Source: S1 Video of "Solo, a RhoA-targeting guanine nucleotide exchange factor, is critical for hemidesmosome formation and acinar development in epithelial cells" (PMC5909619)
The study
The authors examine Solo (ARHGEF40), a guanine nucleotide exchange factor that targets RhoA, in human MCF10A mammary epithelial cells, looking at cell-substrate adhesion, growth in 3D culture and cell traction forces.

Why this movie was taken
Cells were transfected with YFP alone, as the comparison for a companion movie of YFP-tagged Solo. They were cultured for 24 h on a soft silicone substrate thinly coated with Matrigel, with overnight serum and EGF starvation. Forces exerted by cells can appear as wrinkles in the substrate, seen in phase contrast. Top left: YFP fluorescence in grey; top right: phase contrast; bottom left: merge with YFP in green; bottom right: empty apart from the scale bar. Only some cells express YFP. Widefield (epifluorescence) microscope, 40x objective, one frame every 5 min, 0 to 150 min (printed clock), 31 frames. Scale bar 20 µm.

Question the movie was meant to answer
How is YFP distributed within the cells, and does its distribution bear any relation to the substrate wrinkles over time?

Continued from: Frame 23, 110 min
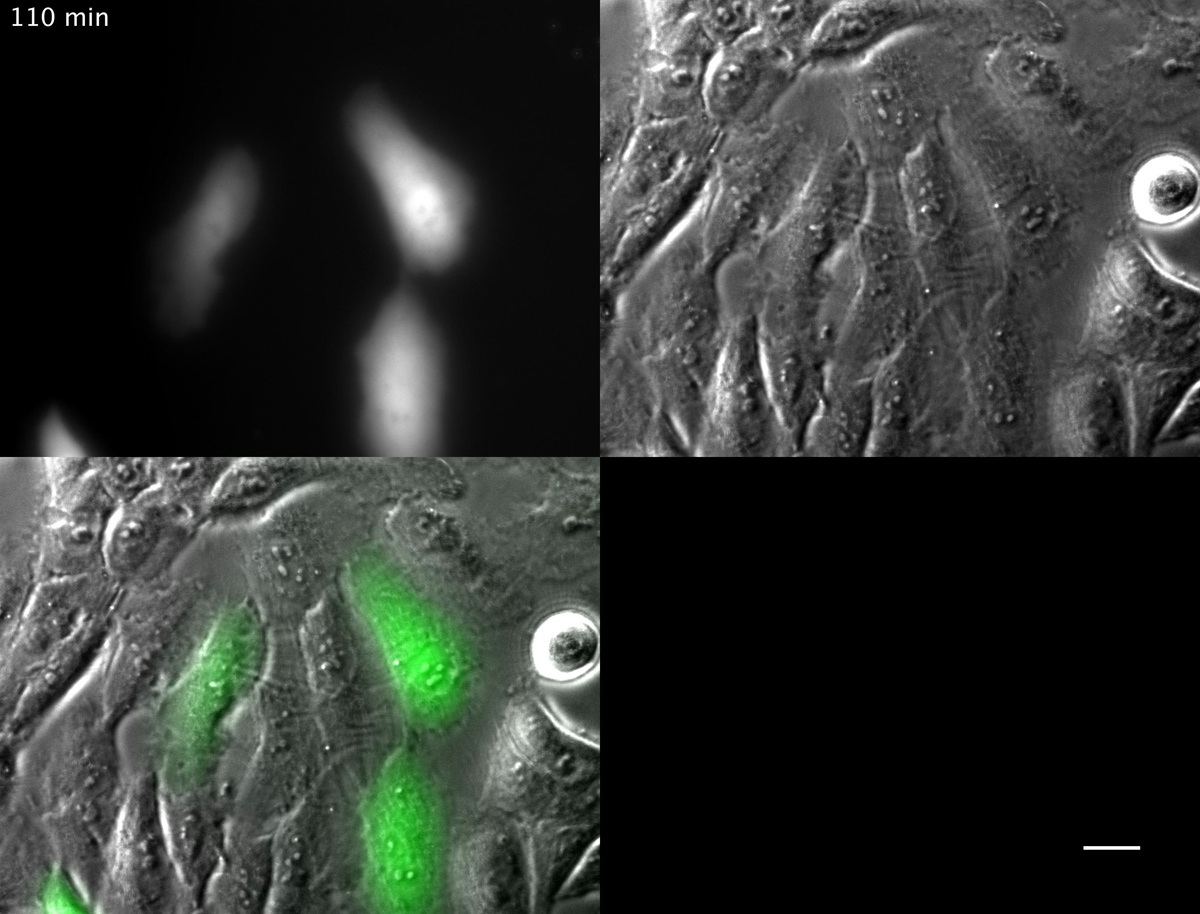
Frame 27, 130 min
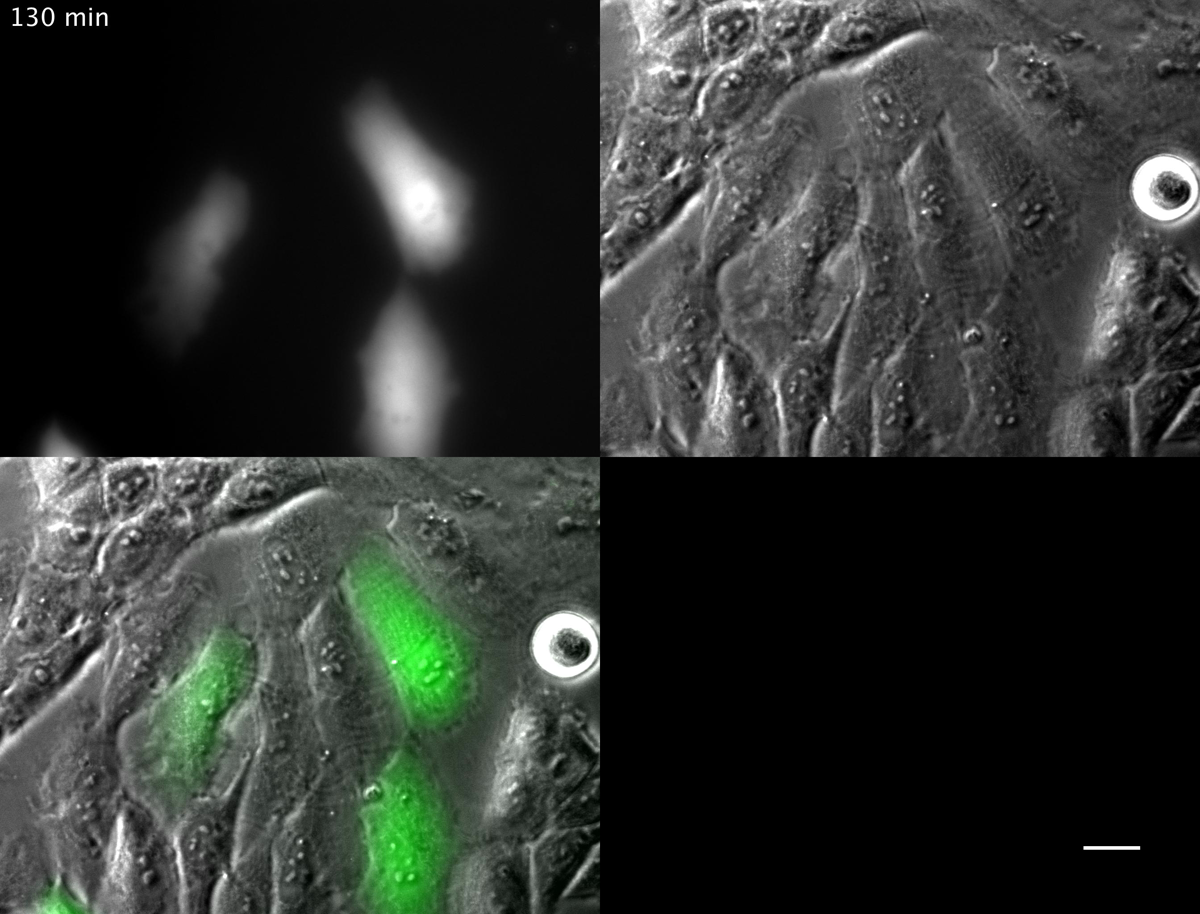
Several cells exchange grip while the central tension eases. The left YFP cell withdraws its upper end and spreads its lower end into the former gap, which is now covered up to the neighbour's smooth curved edge. Faint YFP reaches into this broad, thin lamella, so it is largely that cell's own advancing front rather than a neighbour. Probably old adhesions release as new ones form ahead, a crawling step. Nearby untransfected cells broaden and lose much of their bright relief, and the central folds become faint and short, so contractile load there has probably dropped below the buckling threshold.

Fine transverse folds still lie beneath the right-hand YFP cell. Their stripes show in the merge, but the YFP panel alone stays smooth, so they come from phase contrast rather than protein enrichment. YFP follows the left cell's advance, dimming over its thin front, where one small dim pocket matches a ring-like body or gap in the lamella, not a fold.

The rounded cell remains spherical and undivided. Its core becomes darker and more compact, which fits either chromosome condensation or dying. The neighbours' curved edge toward it persists to 125 min, then is gone by 130, probably a retraction.

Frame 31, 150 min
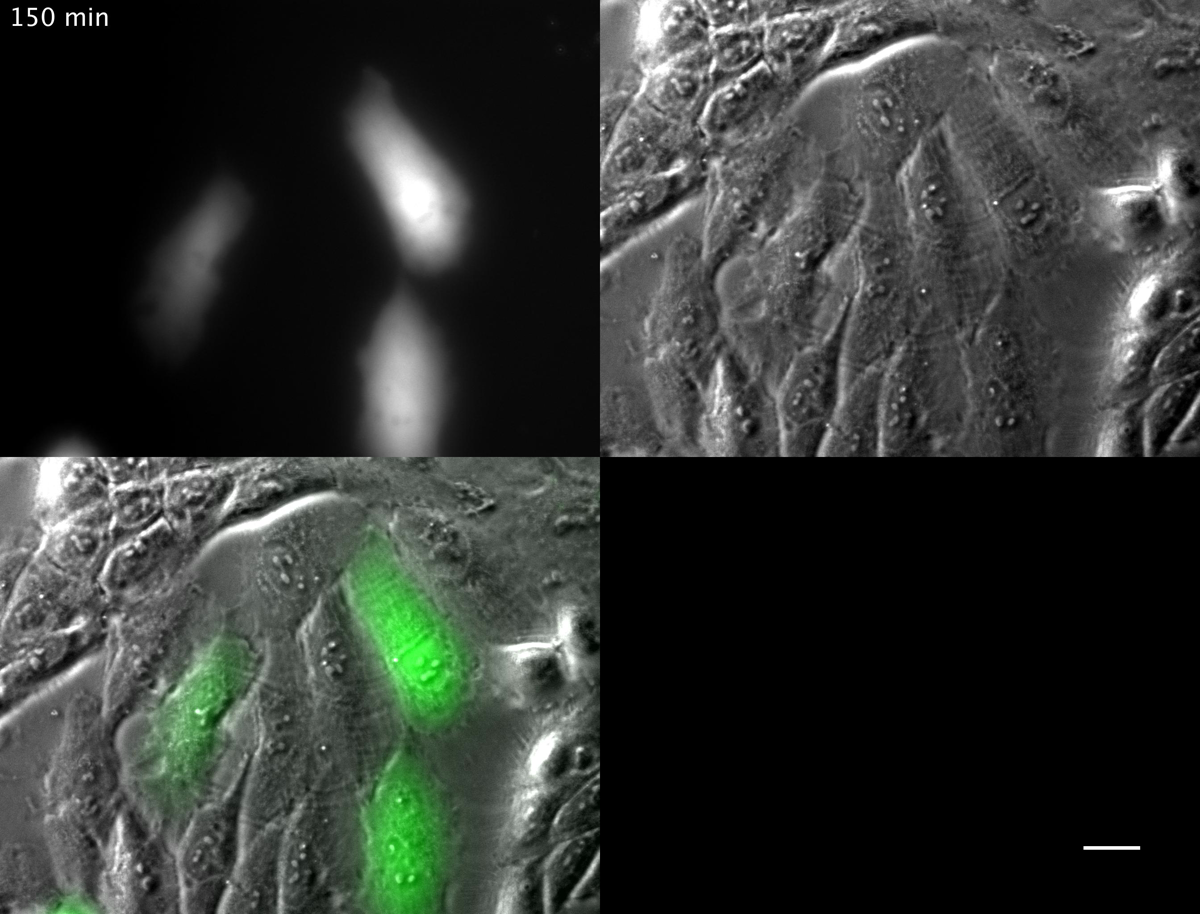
The rounded untransfected cell divides, the third division here, so its earlier rounding was mitotic and the detachment or death alternative can be dropped. It elongates by 135 min, is cleaved into two bright balls by 140 min, and by 150 min at least the daughter nearer the YFP cells is flattening and putting out pointed extensions. Like the earlier pairs, it probably rebuilds adhesions as its cortex softens. The untransfected group below pulls back from the gap, its edge thick and fringed by fine strands, probably retraction fibres still anchored to the film.

Traction persists elsewhere: transverse folds beneath the right-hand YFP cell become slightly sharper, still with one dark line beside its nucleus, and short folds lie within the left YFP cell's own thin lamella.

YFP stays smooth over these folds, following only cell thickness and outline, including a fine upper tip on the right-hand cell. That cell's YFP has brightened until its nucleus reaches the display limit, so smoothness is judged beside the nucleus rather than over it. Throughout the movie, then, YFP shows no visible relation to wrinkles, giving a baseline against which any patterning of YFP-Solo can be judged.

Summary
MCF10A cells pull on the film through integrin adhesions and actomyosin; folds appear where compression passes the film's buckling threshold. The layer is under tension from 0 min, with a central bundle where several cells meet. Tension then moves rather than settling. Folds appear above the right-hand YFP cell by 35 min, strengthen to 65-70 min, weaken from 75 min and are faint by 105 min. The central bundle becomes bolder by 55 min, weakens by 95 min as the left YFP cell withdraws its upper end, and is faint by 130 min. Folds beside the lower YFP cell come and go between 80 and 110 min. Transverse folds beneath the right-hand YFP cell sharpen slightly by 150 min. Three untransfected cells round up and divide: one, already rounding at 0-5 min, is cleaved by 20 min; the second is rounded at 55 min, cleaved by 65-70 min and flattened by 95 min; the third is rounded at 105 min and cleaved by 140 min. The YFP cells stay spread but change shape, and the left one crawls about 35 µm, spreading a thin lamella into a gap. YFP, probably diffusing freely, fills each new outline smoothly.

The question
YFP fills the cells diffusely, brightest over the thick nuclear region, fading toward thin margins and tails, with small dim spots over the nucleoli. It shows no visible relation to the wrinkles: it forms no bands when folds appear (35 min), does not change pattern when they fade (75-110 min), and stays smooth over the sharp folds beneath the right-hand cell (150 min). Stripes in the merge come from phase contrast. Fine YFP texture correlates with phase texture at close to zero on average in each of the three cells (-0.04 to -0.01, though the left cell wanders between -0.19 and 0.16 as it reshapes), against about 0.10 in the single YFP-Solo cell of the companion movie, whose nucleus is also darker than its cytoplasm. The right-hand cell's total YFP rises about 1.6-fold while the others hold roughly steady, perhaps through continued expression, but its pattern does not change. At this resolution the movie answers clearly for the visible pattern, but only partly overall: few cells express YFP, wrinkles are a thresholded force readout, widefield blur could hide weak basal enrichment, and the display saturates over the right-hand nucleus late on. It cannot itself show what Solo does.

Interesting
1. Three untransfected cells divide despite overnight starvation. They may have passed the restriction point earlier, or Matrigel may supply growth signals. The divisions are certain, the cause is not. EdU pulses and a FUCCI reporter, with EGF receptor inhibition, would test this.

2. The central folds become bolder toward the left YFP cell while a neighbour rounds up (55 min). Neighbours may take up load released by the mitotic cell, but that YFP cell also reshapes then and folds above the right-hand cell strengthen too, so confidence is low. Traction force microscopy over many divisions, with and without E-cadherin blocking, would separate these.

3. Folds beneath the right-hand YFP cell run across its long axis and sharpen slightly as it becomes more strap-like (110-150 min). Lengthwise contraction by aligned stress fibres could explain this; the orientation is clear, the mechanism moderately likely. LifeAct imaging and local laser cutting, or ROCK inhibition, should show whether the folds relax.

